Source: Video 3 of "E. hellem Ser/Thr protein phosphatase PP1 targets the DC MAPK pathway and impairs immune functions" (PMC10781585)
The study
The authors infect mice, or cultured cells, with the microsporidian Encephalitozoon hellem, an intracellular parasite, and test what this does to dendritic cells (DCs), including uptake of bacteria, maturation, cytokine expression and interaction with T cells.

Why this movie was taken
It belongs to the phagocytosis test, which compares DCs from E. hellem-infected mice with DCs from uninfected mice (filmed in separate movies). This file is the E. hellem condition; its caption calls the cells "pre-treated", while the text says they were isolated from infected mice. Staphylococcus aureus expressing EGFP was added to the DC culture (20 bacteria per cell according to the figure legend). Green is S. aureus; the grey image appears to be transmitted light. In the related still figure, spores were stained blue with calcofluor white; no blue is evident in the two frames seen. Single panel, 20 frames, 800 by 800 pixels. Frame interval and total duration are not given. Scale bar 2 µm (printed).

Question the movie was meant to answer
How do DCs exposed to E. hellem interact with added S. aureus, and where are the bacteria relative to the cells over time?

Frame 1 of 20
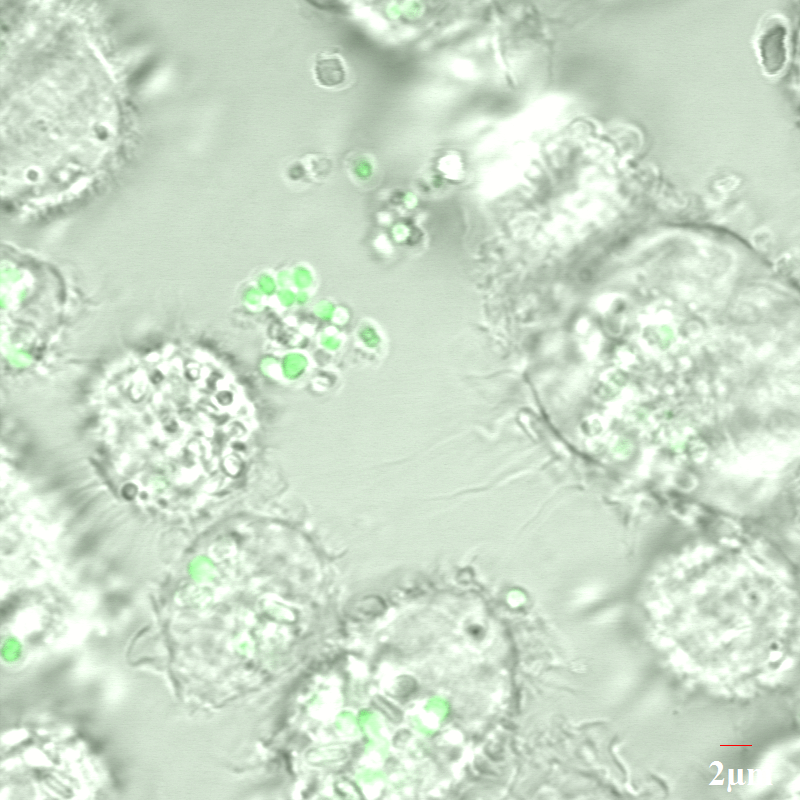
Dendritic cells sample their surroundings by pushing out actin-driven ruffles and fine processes. When receptors bind a bacterium, the membrane closes around it, and the resulting phagosome normally acidifies and fuses with lysosomes, yielding peptides for display to T cells. This experiment asks how DCs exposed to *E. hellem* handle a second microbe, EGFP-expressing *S. aureus*; any deficit or gain can be judged only against the separate uninfected movie.

The encounter is already under way. A grape-like cluster of cocci, typical of staphylococci that stay attached after division, lies free between the cells, beside a rounded, vesicle-packed DC that carries almost no EGFP. Other DCs have bright, coccus-sized EGFP bodies within their outlines, especially the large granular cell below, so they have probably taken up bacteria, although one view cannot exclude cocci resting on top. The big cell beside the ruffled one has only faint, scattered EGFP among its granules, which could mean bacteria being degraded, EGFP dimmed by acid, or cocci out of focus.

The DCs look active, with fringed edges, folded ruffles and thin fibres anchoring them to the substrate. Some oval bodies inside them may be spores, but without visible calcofluor signal they cannot be told from vacuoles or non-fluorescent bacteria.

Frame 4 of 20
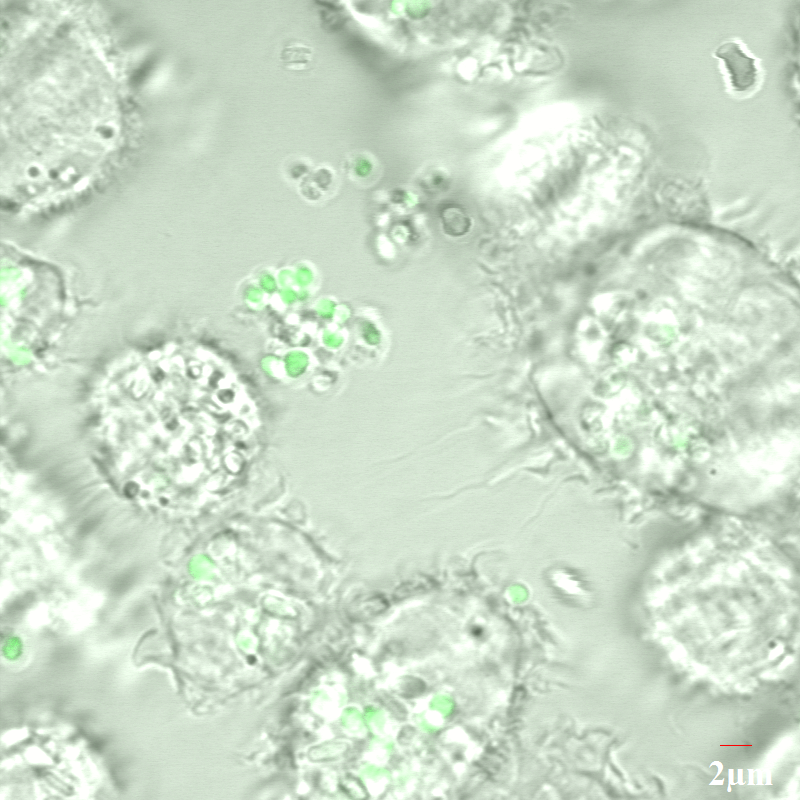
The DCs keep remodelling their surfaces, but no new bacterium is captured. The ruffled DC's rounded folds subside while a thin, granular membrane flap spreads where it meets its large neighbour, and the neighbour's margin puts out fresh spiky folds. This is probably actin assembly and disassembly reshaping the membrane; it resembles the probing that can precede phagocytosis or macropinocytosis, but no cup forms around a coccus.

The staphylococcal cluster holds its arrangement beside the vesicle-packed DC, so proximity has not yet led to engulfment. The single EGFP coccus at the rim of the lower granular DC also stays put, suggesting attachment, while unlabelled free bodies wander and tumble through the medium.

Inside that granular DC, EGFP bodies shift slightly along with nearby granules, which supports internalization, though cocci on a moving surface could do the same. Their EGFP persists, so this interval gives no clear evidence of bacterial degradation.

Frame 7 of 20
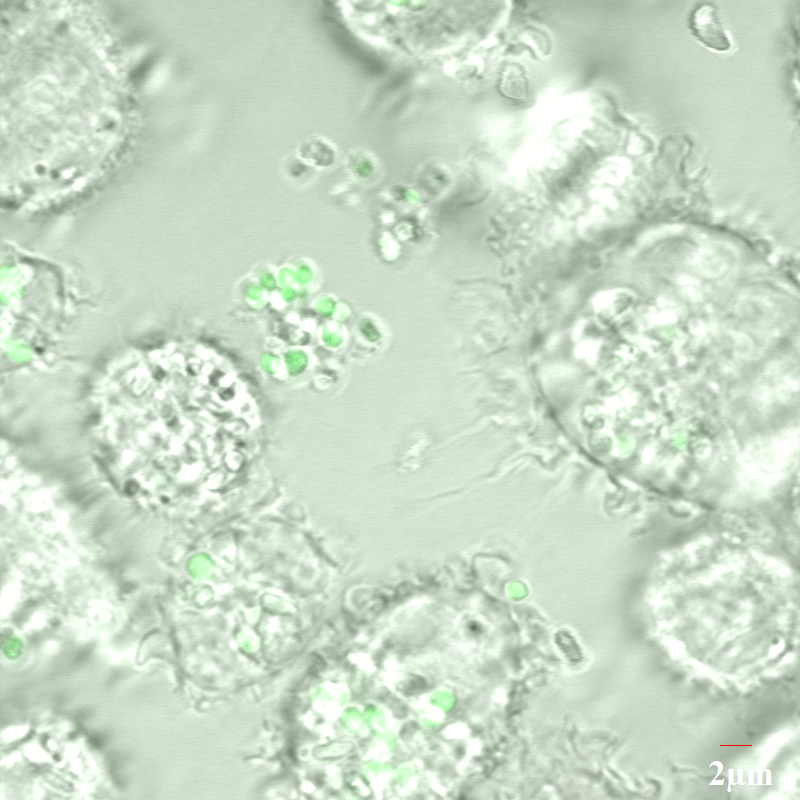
The lower granular DC raises a rounded membrane loop beside the EGFP coccus attached at its rim. The coccus barely moves and still sits outside the loop, so this could be an early attempt at engulfment or just a ruffle that happens to arise there; no closed cup is visible. An unlabelled oval body about 2 µm long also tumbles toward this DC's margin. That size would suit an *E. hellem* spore, but its identity and any attachment remain unproven.

The ruffled DC pushes a thin, smooth sheet out near its contact with the large neighbour, and the sheet then crumples into upright loops. This is probably actin-driven protrusion followed by ruffling, showing that the surface machinery remains active even though no bacterium is caught there. The DC at the upper edge ruffles too, folding membrane beside a bright refractile body at its margin.

The pair of EGFP bodies inside that upper DC slides a few tenths of a micrometre toward the border of the field, so its shrinking signal reflects bodies leaving view rather than degradation. EGFP bodies in the other DCs remain, and the free staphylococcal cluster keeps its arrangement, so neither uptake nor bacterial breakdown is evident.

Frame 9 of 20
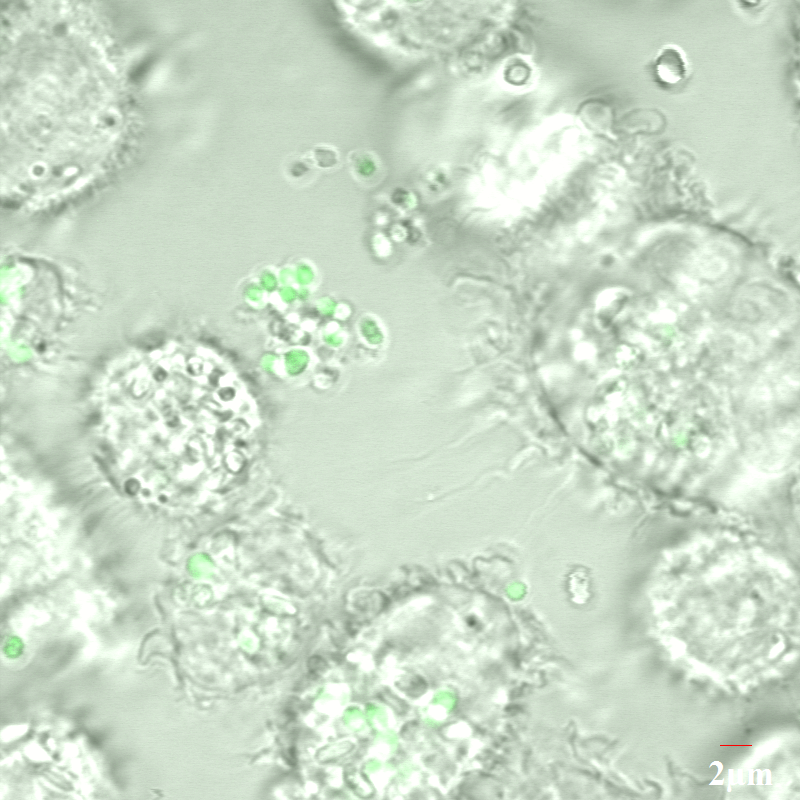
The lower granular DC does not complete an engulfment: the membrane loop beside its rim-bound EGFP coccus collapses into a crinkled fold while the coccus stays in place. This favours a transient ruffle over a phagocytic cup, although the coccus may still be tethered. The unlabelled, spore-sized body tumbles away from this DC's margin, so no firm attachment had formed.

The ruffled DC shifts its protrusive activity. Its tall loops beside the large neighbour crumple into low folds, two smooth, rounded folds balloon from its outer edge, and its thick folded body leans about 1 µm toward the small group of free cocci. Local actin turnover is the likely cause; pressure-driven blebbing could also make the rounded folds. Nothing is enclosed.

In the large neighbour, one faint EGFP body fades while another nearby persists and the surrounding granules rearrange. Movement out of the focal plane is the simplest explanation, though acid quenching or degradation within one phagosome remains possible. The EGFP pair in the upper DC has now almost entirely slid out of the field, and that cell's ruffles subside, so its loss of signal says nothing about bacterial fate. The free staphylococcal cluster is still not taken up.

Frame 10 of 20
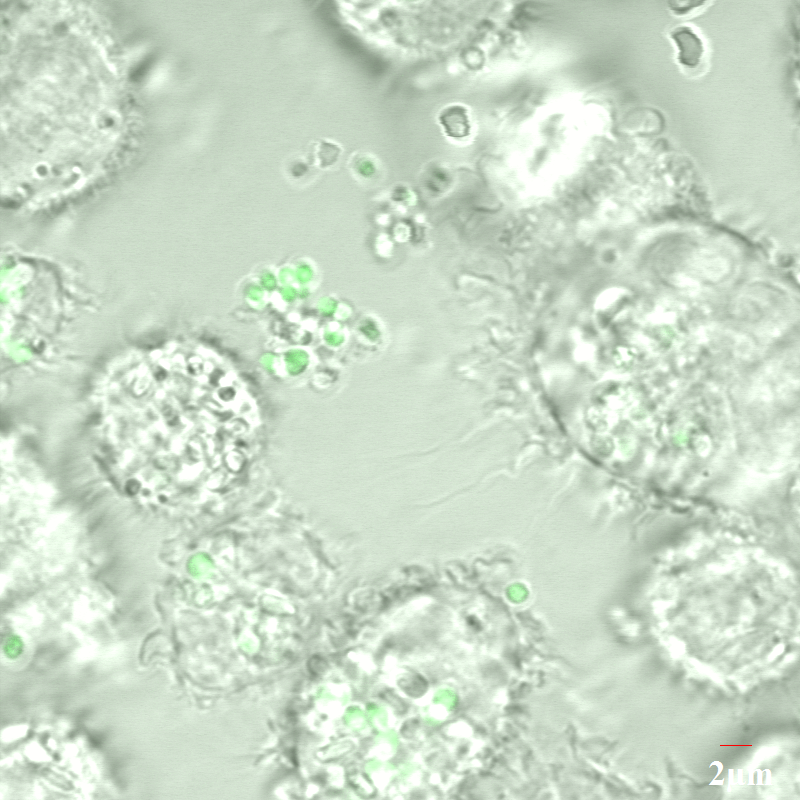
The ruffled DC reverses its lean: the thick, folded body draws back about 2 µm from the small group of mostly non-fluorescent, coccus-like bodies, and a thin sheet with curved edges stands out in the space between. Parts of this sheet's edge were faintly visible before, so it is probably a lamellipodium-like, actin-supported extension left exposed by the retreat, though tilting into focus would help reveal it. It does not wrap any of the cocci. A body that leans in and withdraws without taking anything looks more like undirected ruffling than capture. On the outer edge, only one of the two smooth folds is still distinct, which fits either ruffling or blebbing.

The lower granular DC still holds its EGFP coccus at the rim while the crinkled membrane beside it sinks lower. A lasting tether without engulfment remains the best reading. The EGFP bodies in the lower DCs and the faint ones in the large neighbour can still be detected, so there is no new sign of degradation. In the free staphylococcal cluster, an outlying EGFP body dims and blurs, most simply by rocking out of focus.

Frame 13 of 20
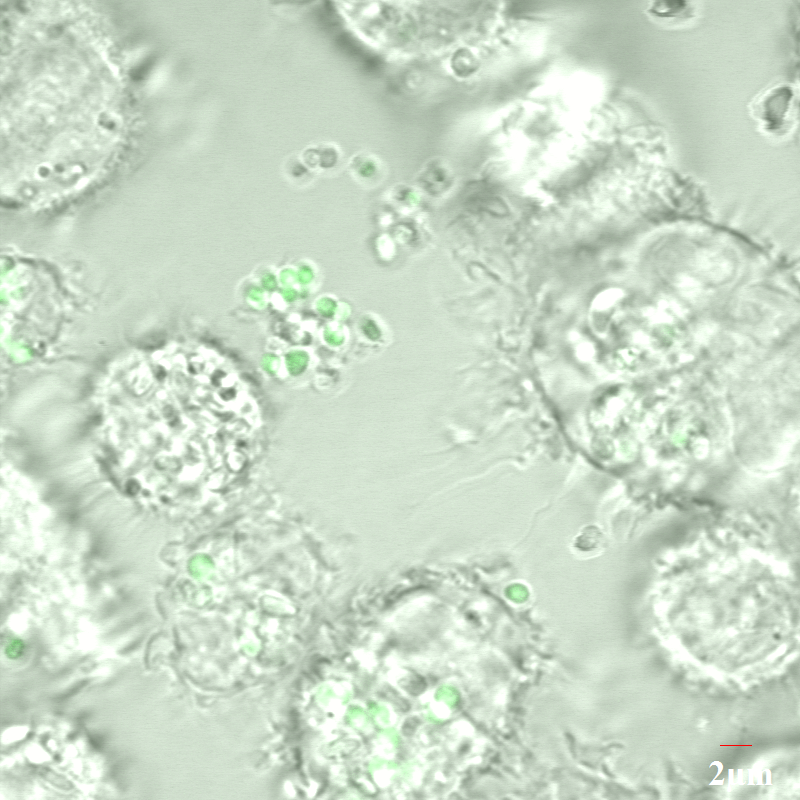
The ruffled DC dismantles the last smooth fold on its outer edge: the rounded loop shrinks, then collapses into low, crinkled membrane while the thick body beside it reshapes. Collapse into crumpled folds looks more like ruffle turnover than a bleb drawn back smoothly, though blebbing is not excluded. On the side nearest the free cocci, its thin sheet persists but wraps none of them. An unlabelled body drifts over that sheet and is gone from view by the end, so the contact was probably passive and brief.

The large neighbour now raises curved folds at its lower margin, near another drifting unlabelled body. No cup surrounds it, and the timing may be coincidence. The DC at the upper edge keeps a round, unlabelled body about 1.5 to 2 µm across at the margin where it had ruffled. The body stays put while free ones tumble past, so it is probably attached or enclosed; it could be a spore, a vacuole or a non-fluorescent coccus.

The lower granular DC still holds its rim coccus without engulfing it. In the free cluster, the outlying EGFP body alternates between sharp and blurred, as rocking would produce. EGFP has weakened both in the lower DCs and in the free cluster, which has lost roughly 30% since the start. Bacteria outside cells cannot be dimmed by phagosomes, so bleaching probably explains much of the fade, and there is no clear sign of new uptake or degradation.

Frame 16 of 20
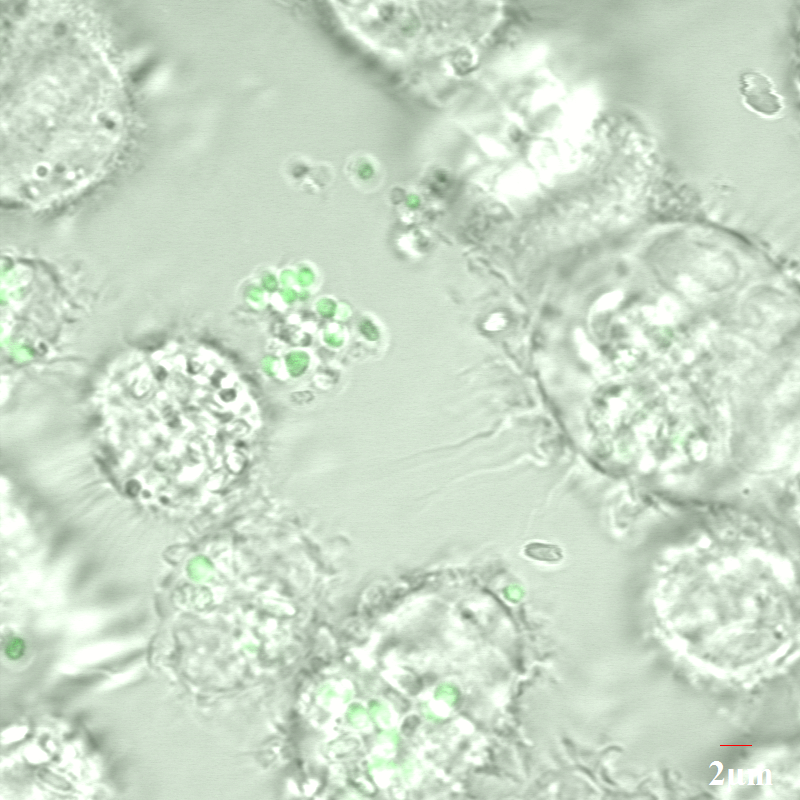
The ruffled DC keeps remodelling the margin facing the free cocci. Its thick body breaks into separate folds, while the thin sheet gathers into small creases along its edge, as expected if actin-supported membrane is folding back rather than advancing. The small, mostly non-fluorescent group beside it tightens: its lower members swing roughly 1 to 2 µm toward the sheet in one step, then stay there, while the upper body barely moves. That could be a pivot around a tethered coccus, a pull by fine processes, or simple tumbling. The group remains outside the cell, with no cup around it.

A mostly out-of-focus DC at the edge of the field also changes. Its bright, granular mass pulls back, or lifts out of focus, from around an EGFP coccus, leaving streaked folds; the coccus itself stays where it was. That coccus was therefore probably outside the cell, a warning that overlap with a cell outline does not prove uptake.

An unlabelled refractile body reaches the large neighbour's margin and lies against its fringe, but whether it is bound is unclear. Another, spore-sized and elongated, tumbles near the lower granular DC without evident attachment. That DC's rim coccus dims but stays in place, more consistent with a focus change than uptake. The lower DCs still hold EGFP bodies, and the large free cluster is not engulfed.

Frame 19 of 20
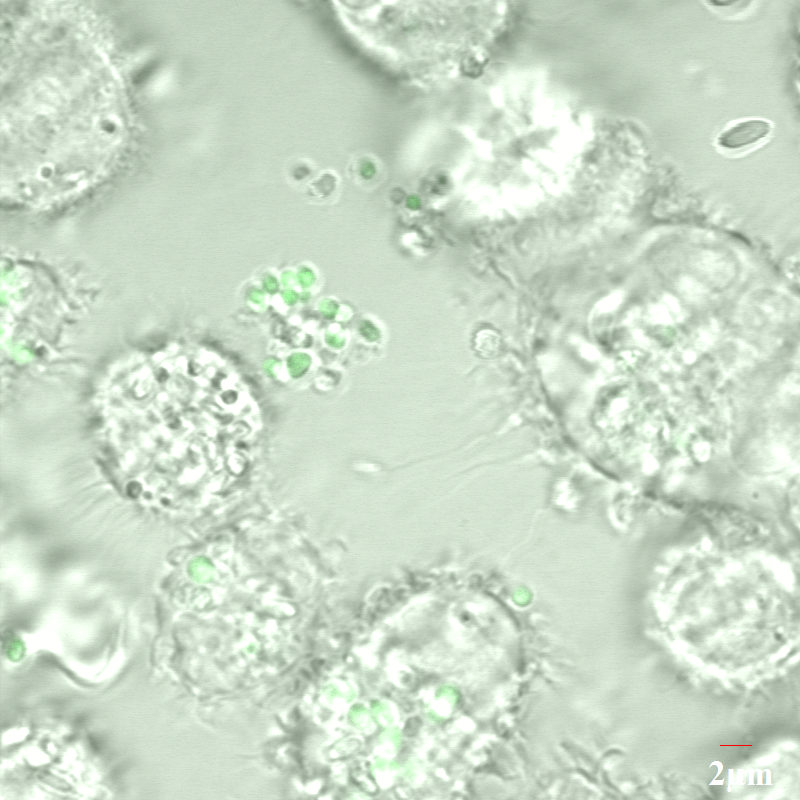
A DC at the edge of the field, mostly out of focus, now shows the strongest surface activity. A streaked fold lengthens into a wavy sheet that reaches its neighbour, the cell with one large EGFP body, then rounds into a broad loop and pulls clear. Rapid actin-driven ruffling is the likely cause, though part of the change could be the sheet moving through focus. One end of the loop lies near an EGFP coccus, but that coccus stays put and is not enclosed.

The ruffled DC's separate folds gather back into one thick crown, whose margin advances about 1.5 to 2 µm toward the small bacterial group. The group holds its tightened position, still outside. Earlier this cell leaned in and withdrew, so the approach need not be directed. The lower DC's rim coccus shifts by about half a micrometre, suggesting a loose tether rather than progressing uptake. The unlabelled body at the large neighbour's fringe jostles there without entering. A small drifting body that had come up beside the free staphylococcal cluster is gone again, while the cluster itself loses no member.

The lower DCs keep their EGFP bodies, but the two in the lower part of the large neighbour sink close to background, well beyond the fade of the free cluster. A shift in focus as granules rearrange is the simplest cause; acid quenching or degradation is possible.

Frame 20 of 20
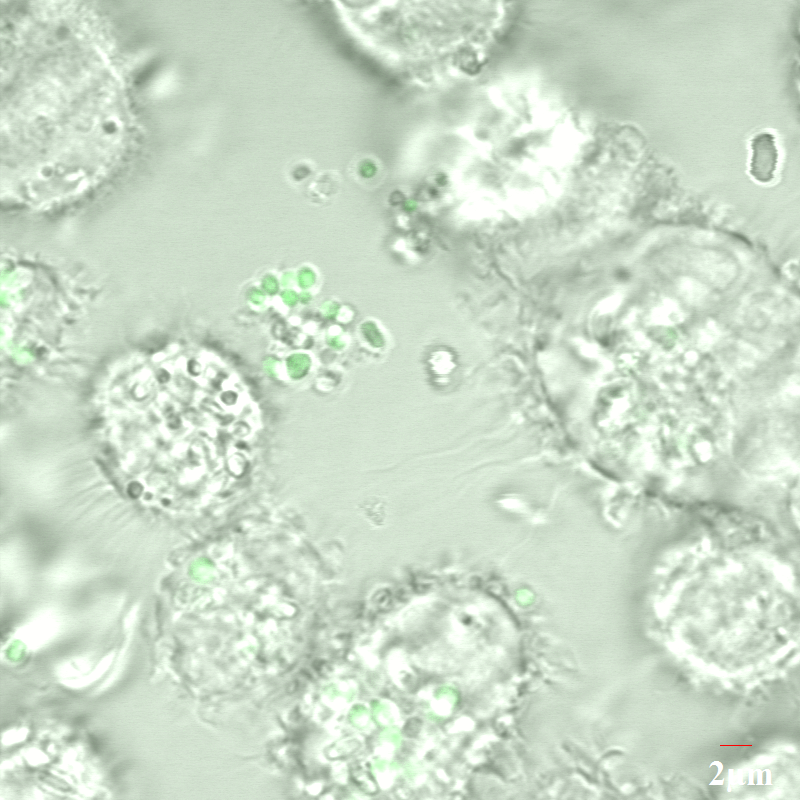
The out-of-focus DC at the edge of the field dismantles its broad loop: the wavy band near the EGFP coccus breaks up, leaving a curved, pleated fold that leans back toward the neighbour holding one large EGFP body. The coccus stays put and unenclosed, so this was probably ruffle turnover rather than capture, with some contribution from focus.

The ruffled DC's thick crown edges a little closer to the small bacterial group, until its margin lies almost against the nearest cocci. The group rocks and loosens slightly but stays outside, with no cup around it. The unlabelled body at the large neighbour's fringe appears to have come free, since a similar body now jostles about 3 µm away in the medium. That argues against firm binding. In the free cluster, the outlying EGFP body looks elongated and sharper, probably a bacterium or pair rotating. The lower DC's coccus remains at its rim.

Across the movie, these DCs ruffle vigorously without a clear completed engulfment, and the EGFP bodies within their outlines were mostly there from the start. EGFP in the free cluster has fallen by about a third, as has that in the lower granular DC, so this shared fade probably reflects bleaching rather than killing. Whether *E. hellem* altered uptake needs the uninfected comparison.

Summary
DCs use actin-driven membrane to probe their surroundings, and bound bacteria can be enclosed in phagosomes for killing and antigen processing. Times are frame numbers, as no interval is given. At frame 1 several DCs already carried EGFP bodies within their outlines, probably earlier uptake, while staphylococcal clusters lay outside. The DCs then remodelled vigorously. The lower granular DC raised a loop beside its rim coccus (frame 7), which collapsed (frames 9–10) without engulfment. The ruffled DC's thick body leaned toward a small bacterial group (frame 9), drew back about 2 µm (frame 10), then advanced again by about 2 µm (frames 16–20), without visible enclosure; the group had tightened in one step by frame 15. A DC at the edge of the field pulled back from, or lost focus around, an EGFP coccus that stayed put (frames 13–16), then threw out and dismantled a broad ruffle (frames 16–20). The large cluster kept its arrangement. EGFP dimmed by about a third in the free cluster and similarly in the lower granular DC, probably by bleaching. In the large neighbour two bodies faded further. The pair in the DC at the upper edge slid out of the field (frames 4–10) rather than fading.

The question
Partly. DCs exposed to *E. hellem* contact *S. aureus*, and some probably contain it: EGFP bodies in the lower granular DC stay among its granules from frame 1 to frame 20 and travel with them, by 0.8 to 0.9 µm relative to the free cluster. Other bacteria remain outside, in the large free cluster, the small group beside the ruffled DC, and a coccus at the lower granular DC's rim. Overlap alone misleads, as the coccus left in place by the edge DC shows. I saw no complete engulfment of an EGFP bacterium; the loop in frame 7 is the nearest candidate, and it collapsed. A single optical view cannot prove internalization, and spores were not identifiable. In the separate uninfected movie many cocci also lie within or against cells from the first frame, and one DC reaches toward a tumbling pair of cocci and then withdraws. Lack of a completed capture here is thus not by itself a deficit. Without time intervals and cell counts, these movies cannot show whether *E. hellem* changes uptake.

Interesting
1. The ruffled DC's thick body approaches the small bacterial group twice, retreating in between, and ends almost against it (frames 7–20). This could be directed approach or retrieval by fine processes, but the retreat at frame 10 makes chance ruffling and tumbling more likely. Confidence in directed capture is low. F-actin imaging in three dimensions, with inert beads and an actin inhibitor as controls, would separate these.

2. Two EGFP bodies in the large neighbour sink close to background by frames 18–20, more than the shared fade seen in bacteria outside cells. EGFP has a pKa near 5.9 and loses fluorescence in lysosomes (PMC4207750), so acidification or degradation could explain the excess, but focus change is at least as likely. The paper's close-up movie of bacteria within DCs also loses about half its EGFP over 20 frames, so bleaching must be corrected first. Confidence is low. Z-stacks with an acid-stable label, a pH dye and bafilomycin would test it.

3. Many coccus-like bodies in the free groups lack EGFP, the vesicle-packed DC beside the large cluster is nearly EGFP-free, and the upper-edge DC keeps a round, unlabelled body at its margin (frames 10–20). Some bacteria may be dead or not expressing EGFP, so EGFP counts could underestimate uptake; some bodies may be spores, vacuoles or debris. Confidence is moderate that non-fluorescent bodies exist, low on their identity. Anti-*S. aureus*, calcofluor and viability staining would identify them, and outside/inside staining would show whether these DCs hold hidden bacteria.

